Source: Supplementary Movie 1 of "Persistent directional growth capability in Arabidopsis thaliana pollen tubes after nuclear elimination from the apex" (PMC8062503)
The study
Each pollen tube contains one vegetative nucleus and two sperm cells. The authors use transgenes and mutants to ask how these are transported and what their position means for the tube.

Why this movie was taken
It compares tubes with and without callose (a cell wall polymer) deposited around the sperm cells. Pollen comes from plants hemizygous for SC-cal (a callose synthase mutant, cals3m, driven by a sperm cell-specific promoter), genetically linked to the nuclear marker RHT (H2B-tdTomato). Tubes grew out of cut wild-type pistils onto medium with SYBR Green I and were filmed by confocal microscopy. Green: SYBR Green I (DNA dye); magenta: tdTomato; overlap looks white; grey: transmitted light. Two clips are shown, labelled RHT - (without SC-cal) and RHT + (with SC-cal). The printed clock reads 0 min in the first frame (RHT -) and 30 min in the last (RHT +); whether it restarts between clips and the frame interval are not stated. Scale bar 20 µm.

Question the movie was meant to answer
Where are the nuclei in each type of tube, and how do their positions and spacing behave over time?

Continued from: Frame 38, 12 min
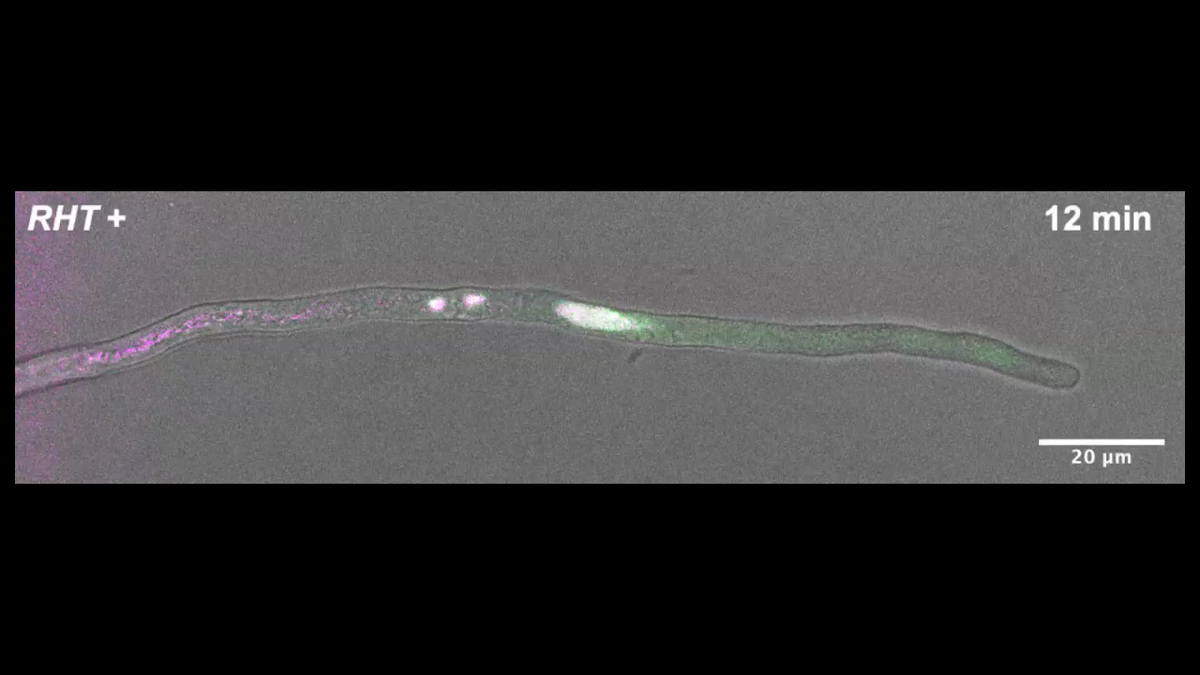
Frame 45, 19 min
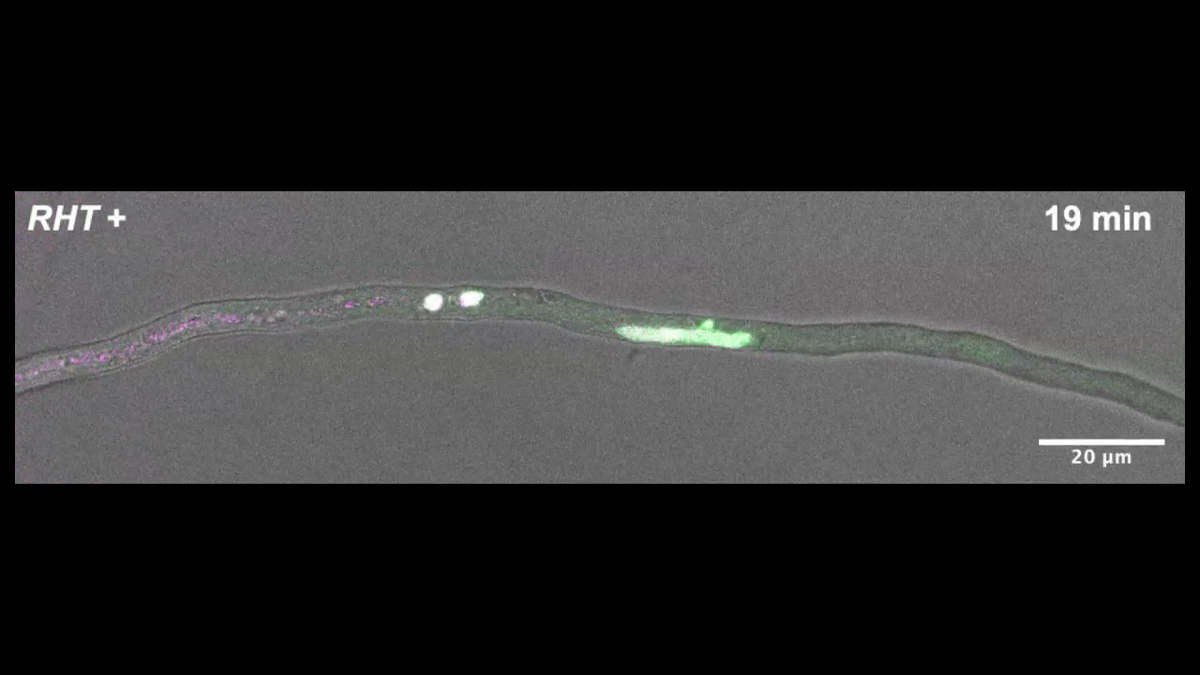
With SC-cal, the vegetative nucleus and sperm cells come together and then part again, so closeness does not restore lasting coupling. The sperm pair advances about 12 µm by 15 min, closing the gap to about 6 µm at 14 min. The vegetative nucleus then surges, its rear gaining about 10 µm from 15 to 17 min, while the sperm nuclei drop back 7 µm and another 7 µm by 18 min. The gap reopens to about 32 µm, yet the sperm nuclei stay about 6 µm apart and end with almost no net advance.

A normal tether should resist this separation, so the callose coat probably weakens it, leaving local streaming or motors to move each cargo. By 19 min the nuclear rear slips back 7 µm while the sperm cells barely advance, narrowing the gap to 24 µm; elastic recoil or local backflow could do this.

The nucleus pinches at 15 min, stretches to about 25 µm, then shortens to 21 µm, keeping a small side lobe. The apex grows nearly 3 µm per minute until it leaves view, apparently unaffected.

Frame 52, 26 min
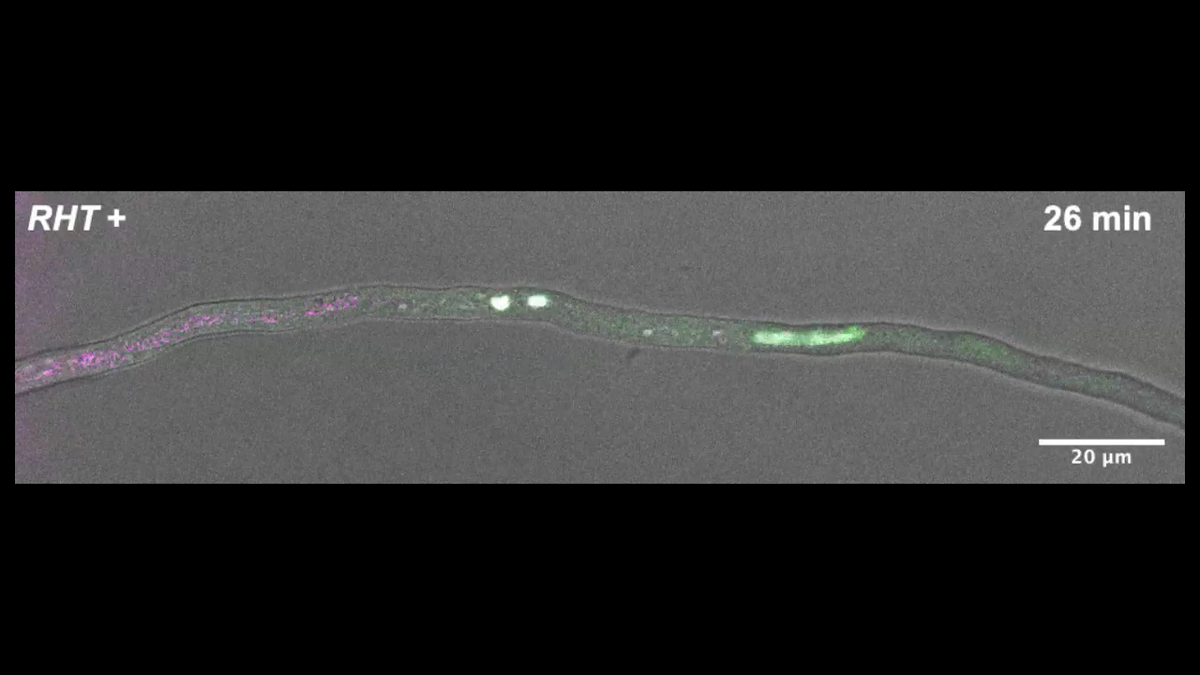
With SC-cal, the vegetative nucleus and sperm cells repeat their cycle of approach and separation, so the loss of lasting coupling seen at 19 min was not a single lapse. Both advance about 8 µm by 20 min with the gap unchanged at 24 µm. The sperm pair then gains another 7 µm while the nuclear rear slips back 6 µm, cutting the gap to about 10 µm at 21 min.

The sperm nuclei next retreat about 11 µm by 25 min. The nucleus, nearly still from 23 to 24 min, surges about 8–11 µm in the final minute of that retreat, then runs forward again alongside the sperm cells, leaving a gap near 35 µm. In the control only the nuclear front moved clearly against the sperm cells; here the whole nucleus, including its rear, does. Callose probably loosens the tether while motors or streaming still move each cargo.

The sperm nuclei stay about 6 µm apart. The nucleus loses its side lobe by 20 min and shortens to about 15 µm during its surge, arguing against a taut rear tether. The apex remains out of view.

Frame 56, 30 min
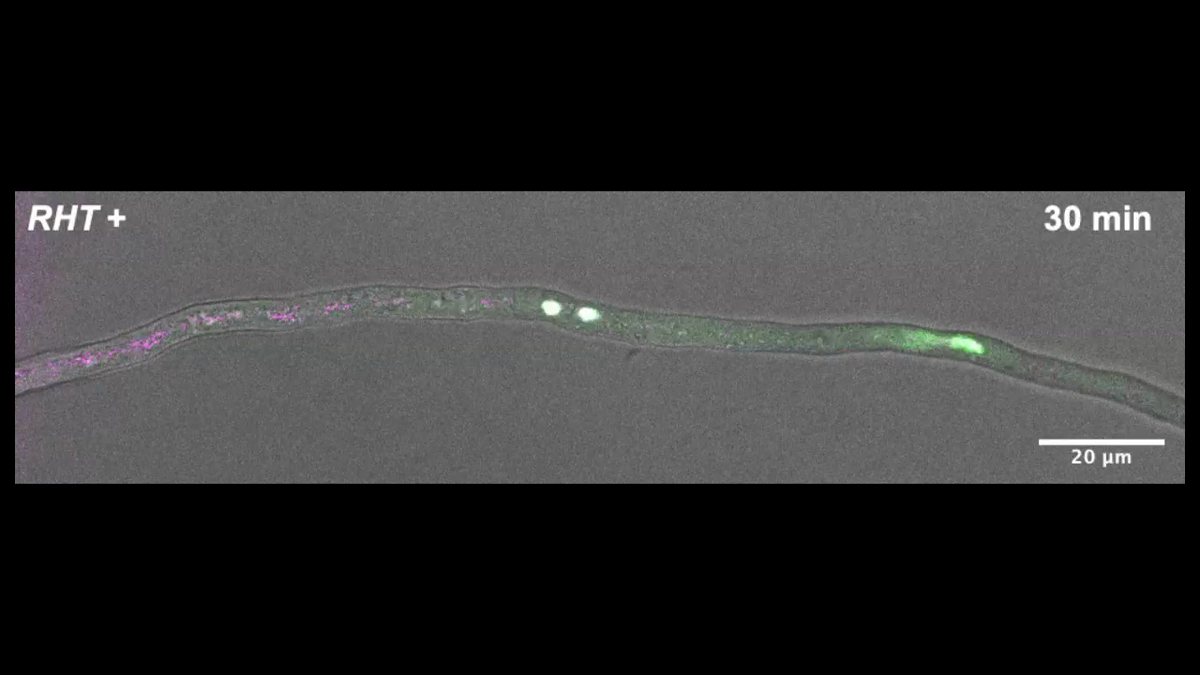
With SC-cal, the vegetative nucleus and sperm cells separate once more, then run forward together without closing the gap. The nucleus first slips back 2–5 µm by 27 min, then reverses and surges about 9 µm from 28 to 29 min while the sperm nuclei are still drifting back, about 6 µm in all. The gap widens from about 35 to 46 µm. In the last minute both advance roughly 12–14 µm, holding that gap, and the sperm nuclei remain about 6 µm apart.

The opposed movements again favour a weakened tether, with motors or streaming acting locally on each cargo. The joint run could be one forward stream spanning both, but the gap also peaked near 46 µm earlier, so a long tether reaching its limit is not excluded.

The vegetative nucleus appears to pinch into two masses with a small front lobe, twists into irregular strands, then gathers at its front with a faint tail. Uneven forces could deform it this way, but it also dims, so parts may have tilted out of focus. The clip ends with the unit still separated and both cargoes mobile.

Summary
A pollen tube extends by adding wall and membrane at its tip while carrying the vegetative nucleus and two sperm cells through streaming cytoplasm. In the control tube (first clip, 0–24 min), these travelled as a close convoy: nucleus first, sperm nuclei 9–10 µm apart behind it. The convoy reversed at about 7, 12 and 16 min and ran forward again, strongly by 21 min, while the nucleus stretched and compacted.

In the tube inferred to carry SC-cal (second clip, 0–30 min), the order was the same, but about 40 µm already separated the nucleus from the sperm cells. The sperm cells nearly caught up by 9–14 min, fell behind to 32 µm by 18 min, closed to 10 µm at 21 min, and trailed by about 46 µm at 29–30 min. From 2 to 30 min both cargoes nevertheless gained roughly 66 µm. Callose probably weakens the tether while motors or streaming still move each cargo. Both tips grew at about 3 µm per minute while visible.

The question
The movie answers partly. Without SC-cal, the vegetative nucleus leads and the sperm cells stay close behind through forward and backward runs; the gap from the lead sperm nucleus to the nuclear rear stays within about 6–14 µm, averaging 10. With SC-cal, the nucleus still leads, but this gap swings between about 5 and 47 µm (2, 12 and 30 min) and is within the control range only about a third of the time. The nuclear front trails the tip by about 76–94 µm in the control (0–9 min) and 52–72 µm with SC-cal (0–18 min), so in this tube losing close contact with the sperm cells does not hold the nucleus back. The sperm cells remain paired and mobile, so coupling to the nucleus appears lost or loosened. Their own motility may also be reduced, as other work on SC-cal suggests (PMC9729840); the movie cannot tell active transport from drift.

The comparison rests on one tube each. Callose and the tether are not visible here, genotype is inferred from RHT, the separation began before filming, and both tips leave view, so later nucleus-to-tip distances are unknown. In the companion Supplementary Movie 2, a thin link joins the lead sperm cell to the nucleus in the tube without SC-cal, and I see none spanning the gap in the tube with it.

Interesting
1. The sperm cells and nuclear rear move together in the control but not with SC-cal. Their minute-by-minute steps correlate at 0.85 in the control and about 0.3 with SC-cal; they move in opposite directions, each by more than 1 µm, in 0 of 24 control steps and 10 of 30 with SC-cal. A lost tether fits, but distance alone could also place the cargoes in different streams. Confidence is moderate with one tube each. Track many tubes with streaming recorded, including naturally dissociated units, whose sperm cells still shuttle (PMC7921805).

2. The sperm nuclei lie about 6 µm apart with SC-cal but 9–10 µm apart in the control. A shared callose coat might hold the pair tightly. Confidence is low: with SC-cal in Supplementary Movie 2 the spacing is about 8 µm, so tubes vary. Measure many tubes with aniline blue and a sperm membrane marker.

3. The vegetative nucleus stretches to 28 µm at 5 min with SC-cal even as the sperm cells approach, so a taut tether is probably not needed to deform it. Confidence is moderate; local motors or streaming are likely sources. Track nuclear shape with actin and microtubule markers, in *wit* or *wip* mutants, and after sperm cell ablation.

